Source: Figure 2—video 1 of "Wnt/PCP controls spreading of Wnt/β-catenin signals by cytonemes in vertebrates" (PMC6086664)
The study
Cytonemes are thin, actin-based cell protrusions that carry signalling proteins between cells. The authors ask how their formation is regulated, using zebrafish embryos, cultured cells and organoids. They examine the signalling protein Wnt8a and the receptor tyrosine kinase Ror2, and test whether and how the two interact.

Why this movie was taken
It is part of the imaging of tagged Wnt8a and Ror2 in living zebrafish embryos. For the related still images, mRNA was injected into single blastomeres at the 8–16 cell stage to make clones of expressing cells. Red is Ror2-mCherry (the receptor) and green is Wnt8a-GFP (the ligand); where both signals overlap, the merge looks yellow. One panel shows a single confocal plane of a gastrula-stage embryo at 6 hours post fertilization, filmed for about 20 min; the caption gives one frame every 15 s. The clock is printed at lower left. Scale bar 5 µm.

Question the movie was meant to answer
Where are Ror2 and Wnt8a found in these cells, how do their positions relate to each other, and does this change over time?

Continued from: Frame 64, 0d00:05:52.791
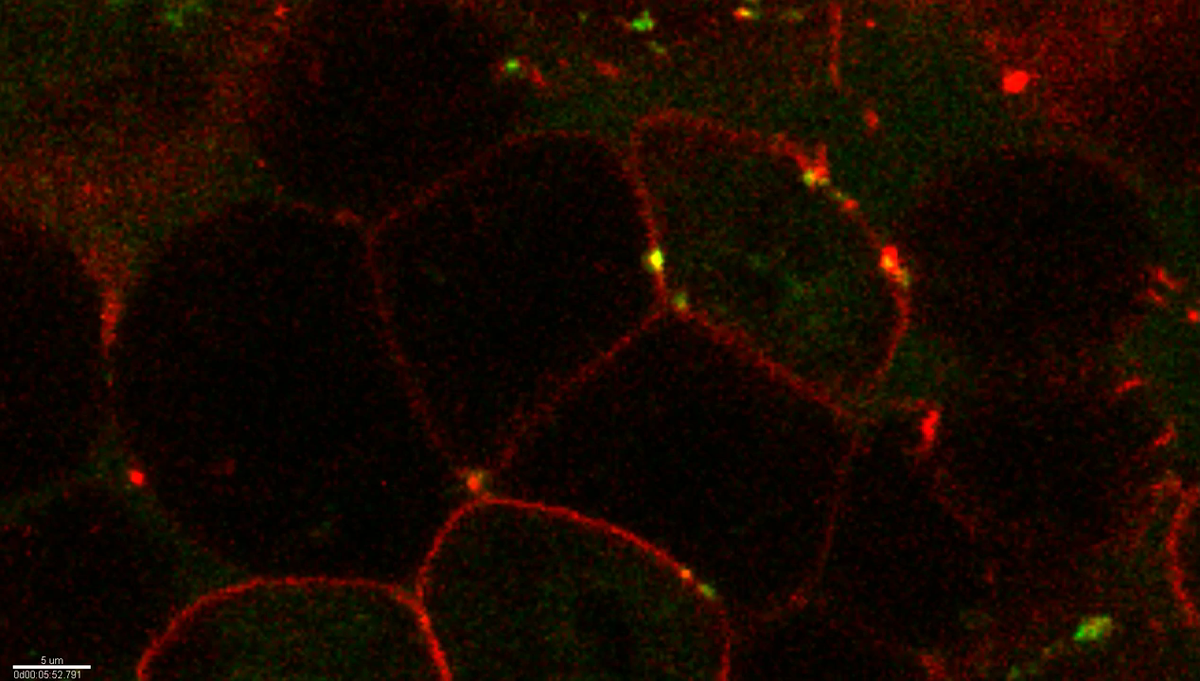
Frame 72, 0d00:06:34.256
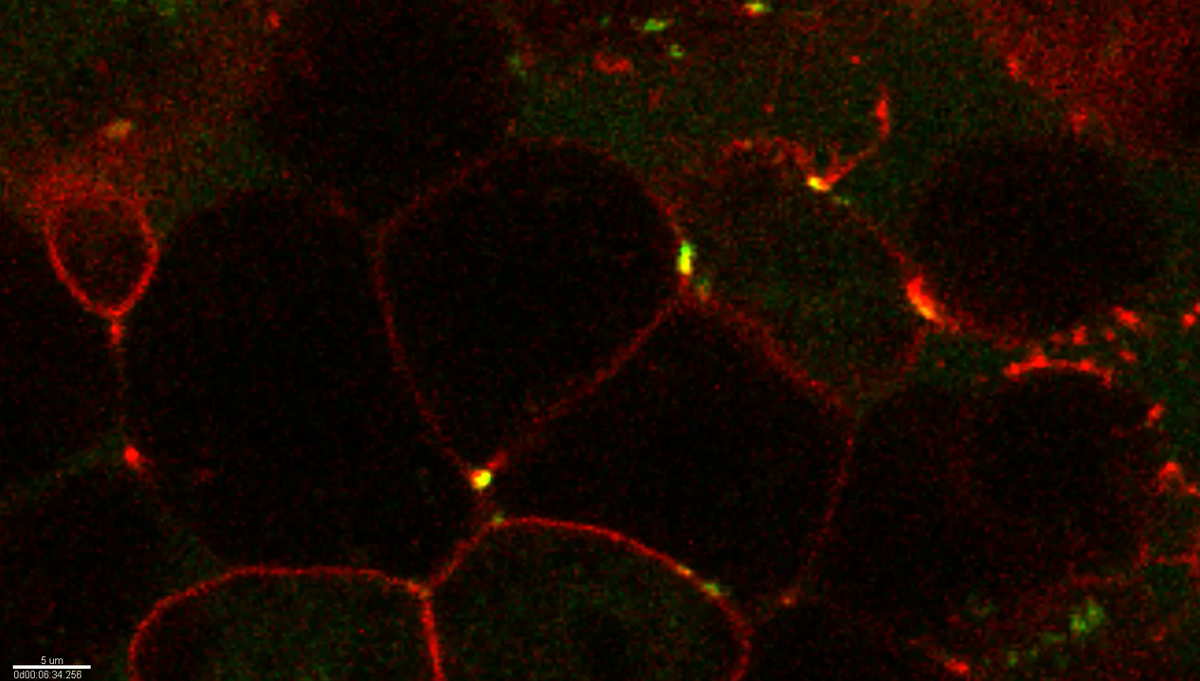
The pinched cell separates into two daughters in this plane. By 6:13 it is two rounded profiles, the upper about 15 by 11 µm, parted by a gap roughly 2.5 µm wide and lined with Ror2 strands. Diffuse Wnt8a haze fills the gap as it fills the other intercellular spaces, but no clear Wnt8a puncta form there, so furrow membranes carry receptor before any visible clustered ligand. A bridge out of plane may still join the daughters. The upper daughter is the dark neighbour from here on.

On the upper right cell, a bent, Ror2-rich protrusion grows from a membrane site already holding both proteins. The short stub there reaches about 7–8 µm by 6:13 and remains at 6:34, while Wnt8a stays bright at its base. A signalling cluster promoting local actin outgrowth would fit, but the tip carries no clear ligand, and movement into the plane could add to the apparent length.

The lower junction regains strong Wnt8a overlap as the lower cell pulls away, leaving a small spot on that cell. The main cluster is therefore probably held by the dark cells' membranes, which show little Wnt8a of their own, as captured ligand would be. The site above the central junction persists.

By 6:34, the rounded Ror2 profile beside the left cell returns, again without clear Wnt8a; recurrence suggests repeated blebbing or a neighbour crossing the plane.

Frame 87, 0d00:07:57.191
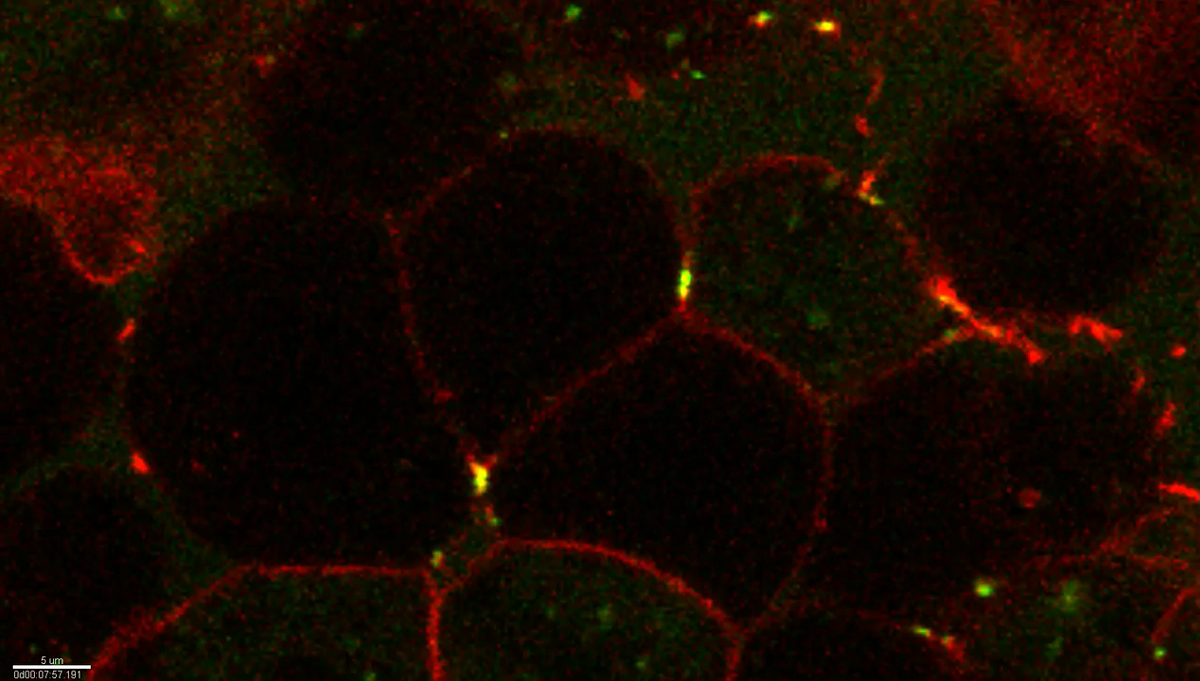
Ror2 and Wnt8a persist together at the two longest-lived sites while cells bleb and re-establish contact around them. The cluster above the central junction lasts to nearly eight minutes, and the lower-junction cluster elongates into stacked beads. Smaller sites turn over: the Wnt8a-rich bead on the lower cell's contact is lost by 7:36.

The upper right cell pushes out a small bulge by 6:54 that broadens into a smooth dome by 7:36, probably a pressure-driven bleb. The bent protrusion loses its continuous outline by 7:15, leaving Ror2 fragments above weaker Wnt8a at its base, consistent with retraction or movement out of plane.

As the gap beneath this cell closes, its Ror2 patch joins a strand on the new edge of the dark neighbour, left by the division, into a band about 8 µm long. Wnt8a overlap there peaks around 7:15–7:36, then weakens, suggesting that membranes brought together pool their clusters.

Beside the left cell, the rounded Ror2 profile expands to nearly 10 µm across by 6:54, shrinks with a ragged edge by 7:15, and rounds out again by 7:57. Repeated swelling and collapse within about 40 s favours blebbing over a passing neighbour.

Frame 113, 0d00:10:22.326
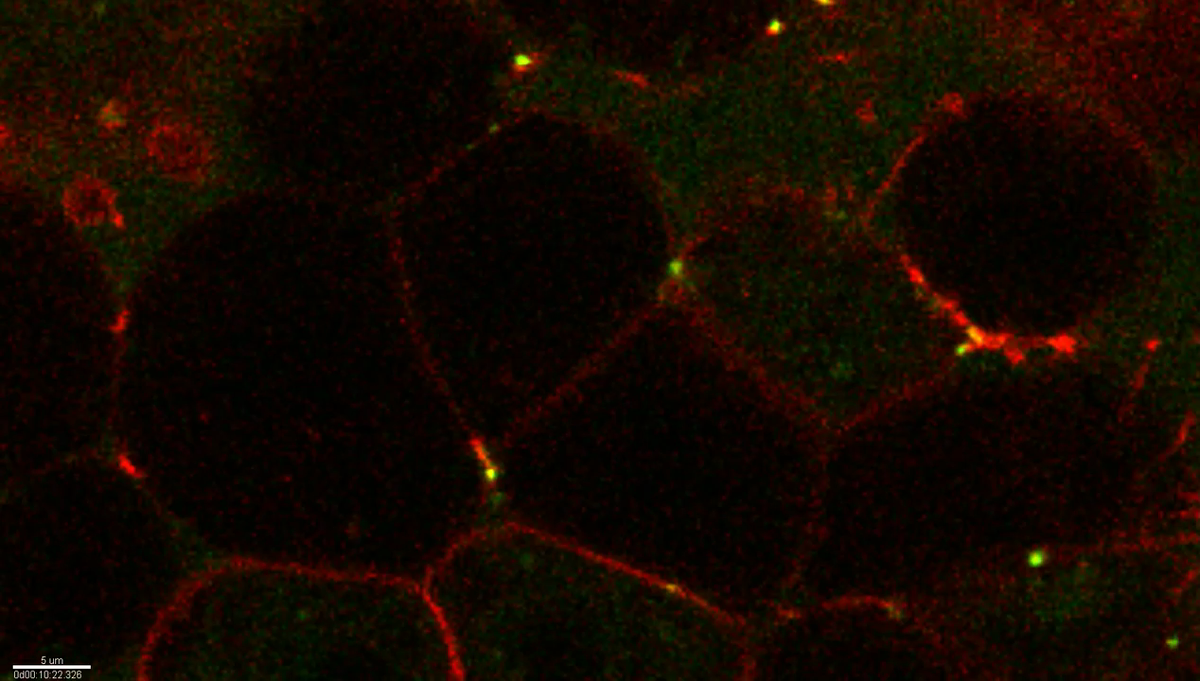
The longest-lived shared site, above the central junction, now breaks down. Wnt8a and Ror2 are compact there until about 8:18, thin out from 8:39 and turn hazy by 10:02, leaving a small Wnt8a-rich spot at the junction. The contact also shortens, so remodelling, endocytosis or loss from the plane could explain this. At the lower junction the proteins partly sort, with Ror2 along a strand and Wnt8a concentrated at its lower end.

A stabler pairing forms at the vertex below the upper right cell, where a Wnt8a-rich spot persists beside a double-positive one from about 8:39. Next to it, the dark neighbour rounds up and the Ror2 strands along the interface between the two daughters compact into a cup beneath it. The membrane left by division thus gathers receptor, while Wnt8a stays mostly at its vertex.

The straight Ror2 rod near the earlier bent protrusion lengthens from about 4 to 9 µm and ends as part of this neighbour's outline. It, and perhaps the bent protrusion I called outgrowth, was probably cell-edge membrane cut edge-on.

Beside the left cell, the rounded profile is a smooth ring at 8:18 but breaks into Ror2 fragments by 8:39; small rings follow, possibly bleb remnants.

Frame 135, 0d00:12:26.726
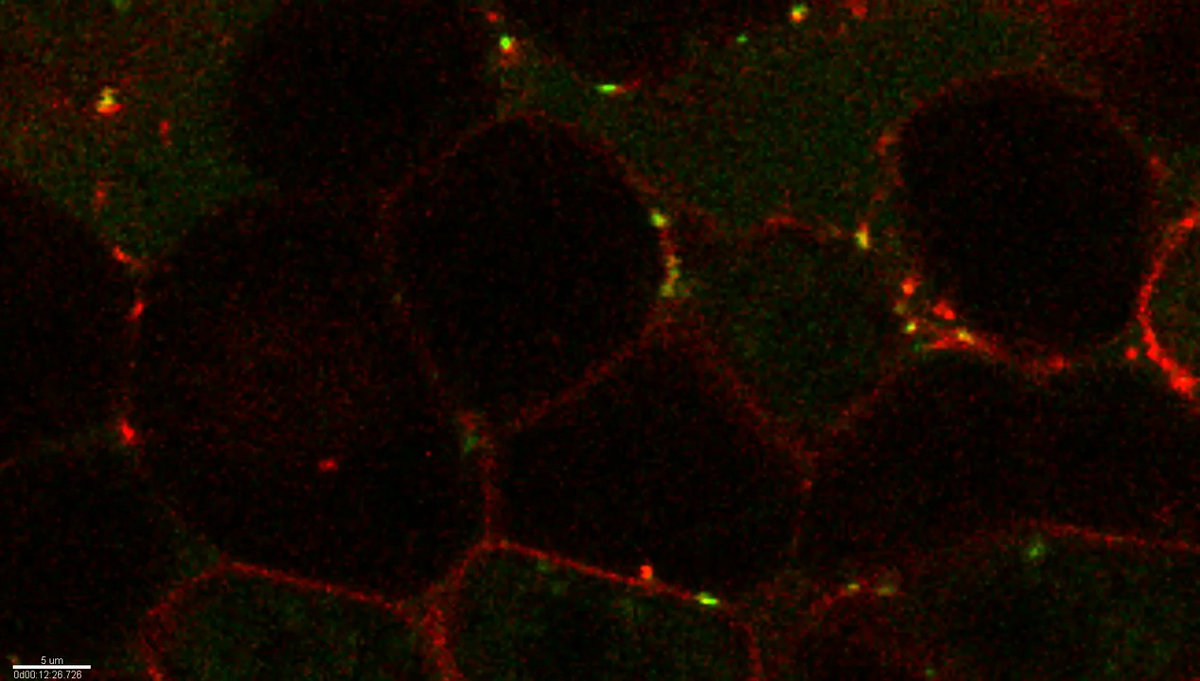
Wnt8a and Ror2 reassemble at the site above the central junction, so the breakdown I described was temporary. A compact double-positive cluster is back by 10:43, while the contact is still only 3–4 µm long. As the contact lengthens to about 6 µm, a second shared spot appears about 5 µm along it by 11:24. Both persist to 12:26, about 4 µm apart, the lower one now beaded. Because the cluster returned before the contact lengthened, contact length alone does not explain its loss, and refocusing remains as likely as new assembly.

The lower junction does the opposite. Its pairing holds until 11:24, then both proteins fade to a haze by 12:26, so here the receptor does not clearly outlast its ligand.

Beneath the rounded dark neighbour, the Ror2 cup breaks into beads, briefly fuses at 11:24, then breaks up again, with Wnt8a on only some beads. A double-positive spot at this cell's upper vertex persists from 10:43. On its far side, Ror2 fragments give way to a smooth, dense contact by 12:26 without clear Wnt8a, probably a neighbour's edge moving in.

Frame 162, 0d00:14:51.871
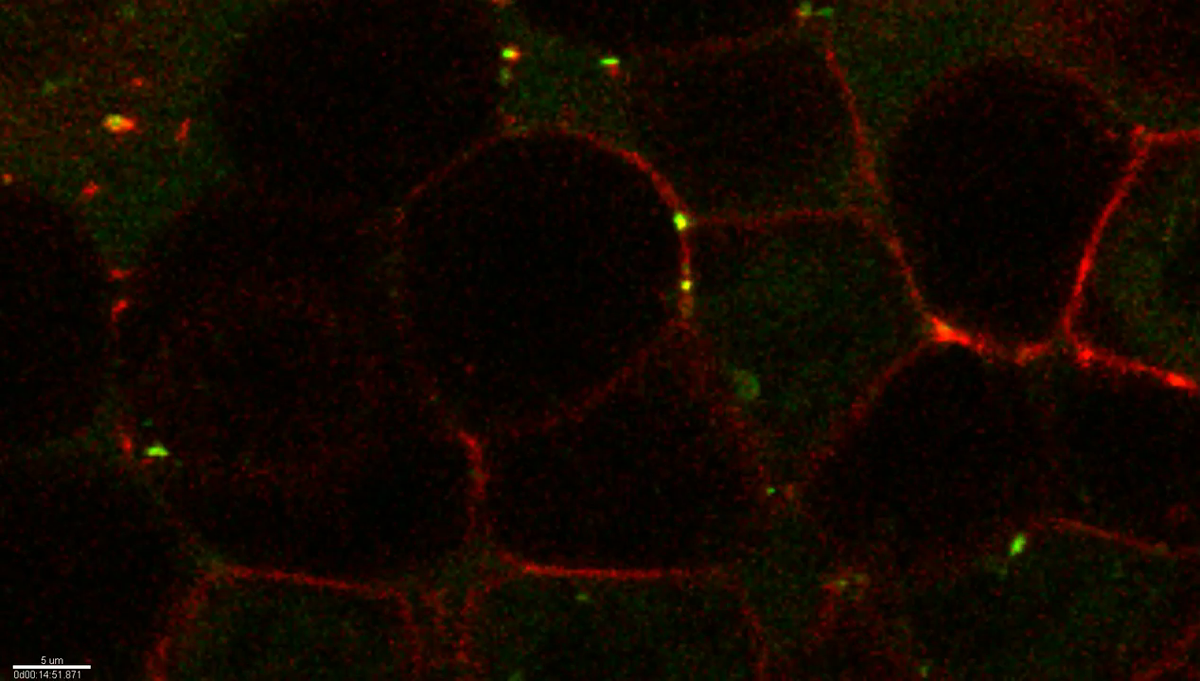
Wnt8a and Ror2 keep two compact clusters above the central junction, about 4 µm apart, and the upper, Wnt8a-rich one proves to sit on the dark cell's membrane. At 13:08–13:28 the upper right cell's edge meets that membrane below the spot, which then faces the intercellular space. The dark cell shows little Wnt8a of its own, so this may be captured ligand. By 14:31 another dark cell has come into view above, the upper right cell's arched edge has become a straight Ror2-lined contact, and the spot lies at the resulting three-cell vertex. Intercalation or a deeper cell rising into the plane could explain this.

The rounded dark neighbour regains an angular shape as adjoining edges close in. Its Ror2 beads merge into a continuous contact with a dense vertex. Wnt8a along it thins, and the upper-vertex spot is lost after 13:28, but weak overlap remains at the dense vertex at 14:31 and 14:51. The lower junction also regains dense Ror2 without clear Wnt8a, so receptor accumulation there can do without detectable ligand.

Inside the upper right cell, a Wnt8a-positive body nearly 2 µm wide persists from 13:08 without obvious Ror2, probably an endosome or secretory compartment, where the two proteins are separate.

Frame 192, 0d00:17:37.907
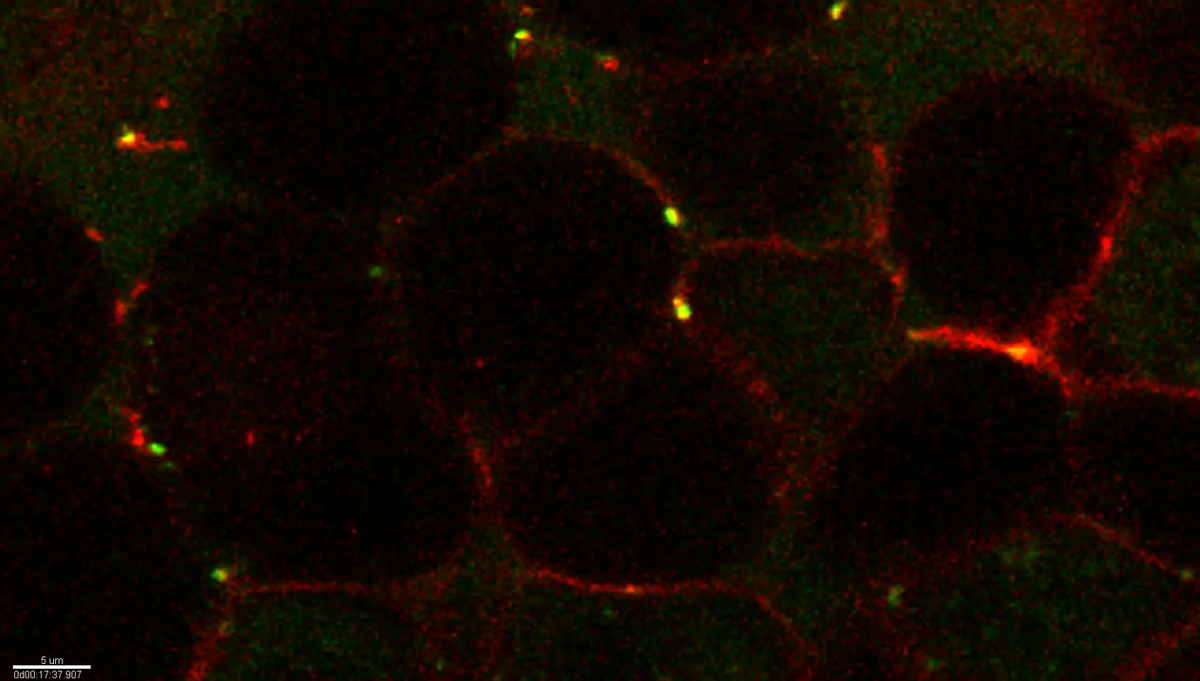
The dense Ror2 contact beneath the dark neighbour keeps its Wnt8a, which strengthens and shifts along it. Overlap that was weak at the contact's left vertex at 15:12 brightens by 15:53. By 16:35 the vertex has opened into a small gap, and Wnt8a stays at the contact's parted end, as if held by the contact rather than by the vertex. By 17:37 overlap is stronger near the opposite vertex, where Ror2 is also dense. Redistribution along the membrane, local vesicle docking or refocusing could explain this. A separate shared spot on the contact leading up from the left vertex is visible only from about 15:12 to 16:15.

The two shared spots above the central junction separate from about 4 to 6 µm, with the lower brightening after 16:56. The three-cell vertex now meets the contact between them, so the upper cluster is not tied to that vertex.

Inside the upper right cell, the Wnt8a body is lost by 17:37. At upper left, Wnt8a caps a roughly 4 µm Ror2 rod lying in the intercellular space. It resembles a ligand-tipped cytoneme, but neither its base nor any transfer is visible.

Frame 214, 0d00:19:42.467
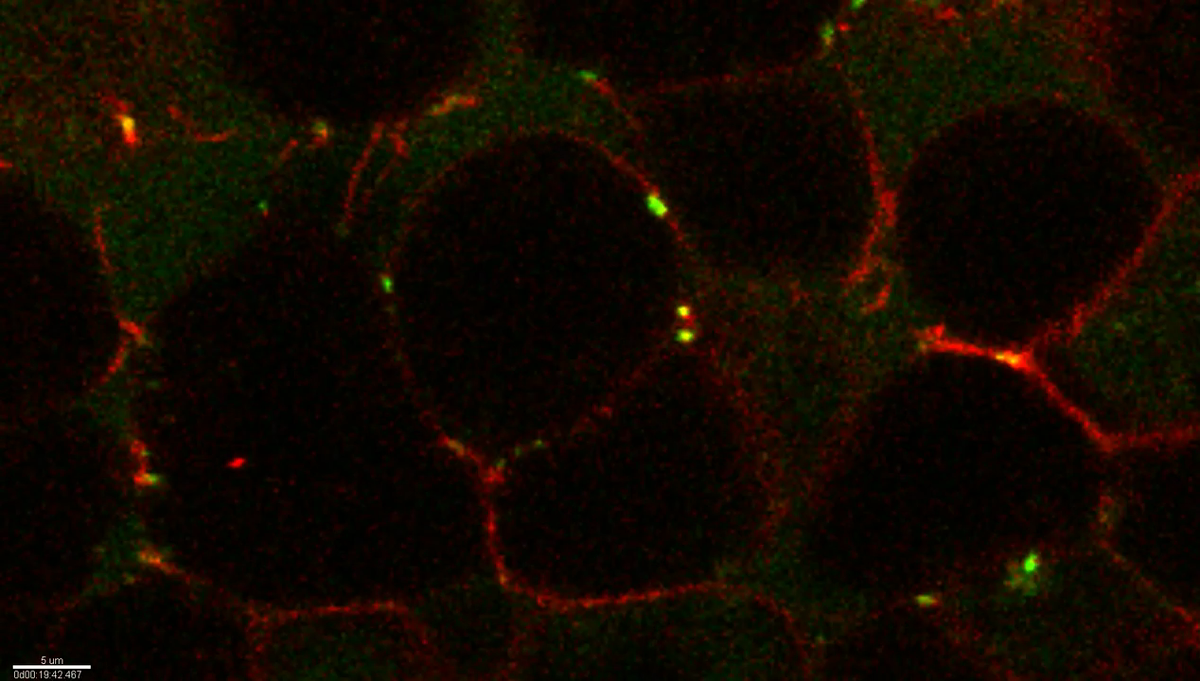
Wnt8a and Ror2 end the movie still paired at selected membrane sites, while cell contacts are reshaped around them. Above the central junction, the lower cluster separates by about 19:00 into two double-positive beads that persist. The upper one dims at 18:19–18:40, then recovers with Wnt8a dominant. The contact that had met the membrane between them dissolves into haze, so these clusters do not depend on that vertex, at least in this plane.

Beneath the dark neighbour, the shared vertex spot persists while the contact running from it toward the lower right lengthens from about 3.5 to 7 µm, mostly by 19:00. This new stretch carries Ror2 without clear Wnt8a, as expected if cell rearrangement extends receptor-bearing membrane but leaves clusters local; beyond its far end, a small shared spot brightens at 19:22, then fades.

A Wnt8a-rich cluster with little Ror2 grows just inside the edge of the lower right cell, in a body that already carries Wnt8a haze, so a secretory or endocytic compartment is likely. A Ror2-only spot persists inside the left cell, suggesting partly separate trafficking. The upper-left Ror2 rod fragments by 18:19 although Wnt8a remains, weakening its cytoneme reading. New Ror2 strands in the upper gap could be protrusions or parted membranes; no transfer is seen.

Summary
Cells of the zebrafish gastrula carry Ror2 along much of their plasma membrane but concentrate Wnt8a in puncta. Many puncta overlap Ror2 patches at contacts and cell junctions. A fainter, diffuse Wnt8a haze fills the spaces between cells and is nearly absent from the dark-bodied cells. In other work, Wnt8a travels on filopodia and clusters on receiving cells [PMC3888416], so membrane sites holding ligand and receptor could be places of export, reception or both.

The pair above the central junction is present at 0:00 and persists for about eight minutes while its contact moves. It thins between 8:39 and 10:02, re-forms by 10:43, and ends as separated clusters at 19:42. The lower junction gains strong Wnt8a by 1:44, loses and regains it, and loses it again after 11:24, while dense Ror2 returns alone. Many smaller sites turn over within 20–40 s. Meanwhile the large dark cell rounds up by 2:46, pinches at 5:52 and is two daughters in this plane by 6:13. Ror2 strands along their interface become a cup around 10:22 and a continuous contact by 14:51. Other cells bulge and probably bleb. Rods with Wnt8a near one end appear several times, one gaining Wnt8a at 3:06 and keeping it to 4:09, but no complete cytoneme or ligand transfer is seen.

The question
The movie answers partly. Ror2 is broadly membrane-associated and locally enriched, whereas Wnt8a is mainly punctate, with a diffuse pool between cells. They share contact clusters at 0:00, 2:04 and 5:52, and beads at 19:42. Overlap is selective: much Ror2 membrane lacks clear Wnt8a, and some Wnt8a has little Ror2, as in the upper spot at 0:00 and the cluster inside the lower right cell at 19:42. The relationship changes: some pairings last minutes, others dissolve, re-form or shift in proportion (10:22 compared with 5:52). Persistent pairing that moves with a contact argues against chance. However, one optical plane cannot separate turnover from focus changes. Overall Ror2 signal also falls by nearly half during the movie, as bleaching would cause, so late shifts toward Wnt8a need care. Overlap of tagged, expressed proteins does not show binding or signalling.

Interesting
1. Long-lived shared clusters lie on membranes of cells with little Wnt8a of their own. The lower-junction cluster stays with the dark cells as the lower cell withdraws at 6:34, and at 13:08 the upper spot faces the intercellular space on a dark cell. They may be captured ligand; in later zebrafish work Wnt5b and Ror2 are handed over together and taken up [PMC10764289]. Confidence is moderate for the position, low for the cause. Separately labelled source and receiver clones would test this.

2. New contacts often carry Ror2 without matching Wnt8a puncta, including the lower-left contact at 5:52, the division furrow at 6:13 and the lengthened contact at 19:42. Receptor may spread with membrane while ligand clustering needs an additional local step. Confidence is moderate for the pattern, low for the cause. FRAP, photoconversion and endogenous tagging could compare their mobility.

3. Diffuse Wnt8a signal enters the furrow as the daughters part, reaching the level of other intercellular spaces. Secreted signals collect in such cavities in zebrafish blastulae [PMC9569377], and in frog embryos only a small part of Wnt8 diffuses freely [PMC8139832]. Confidence is moderate that the pool is extracellular, low that it is intact Wnt8a rather than freed GFP. Secreted GFP, an uninjected control and an extracellular nanobody would distinguish these.

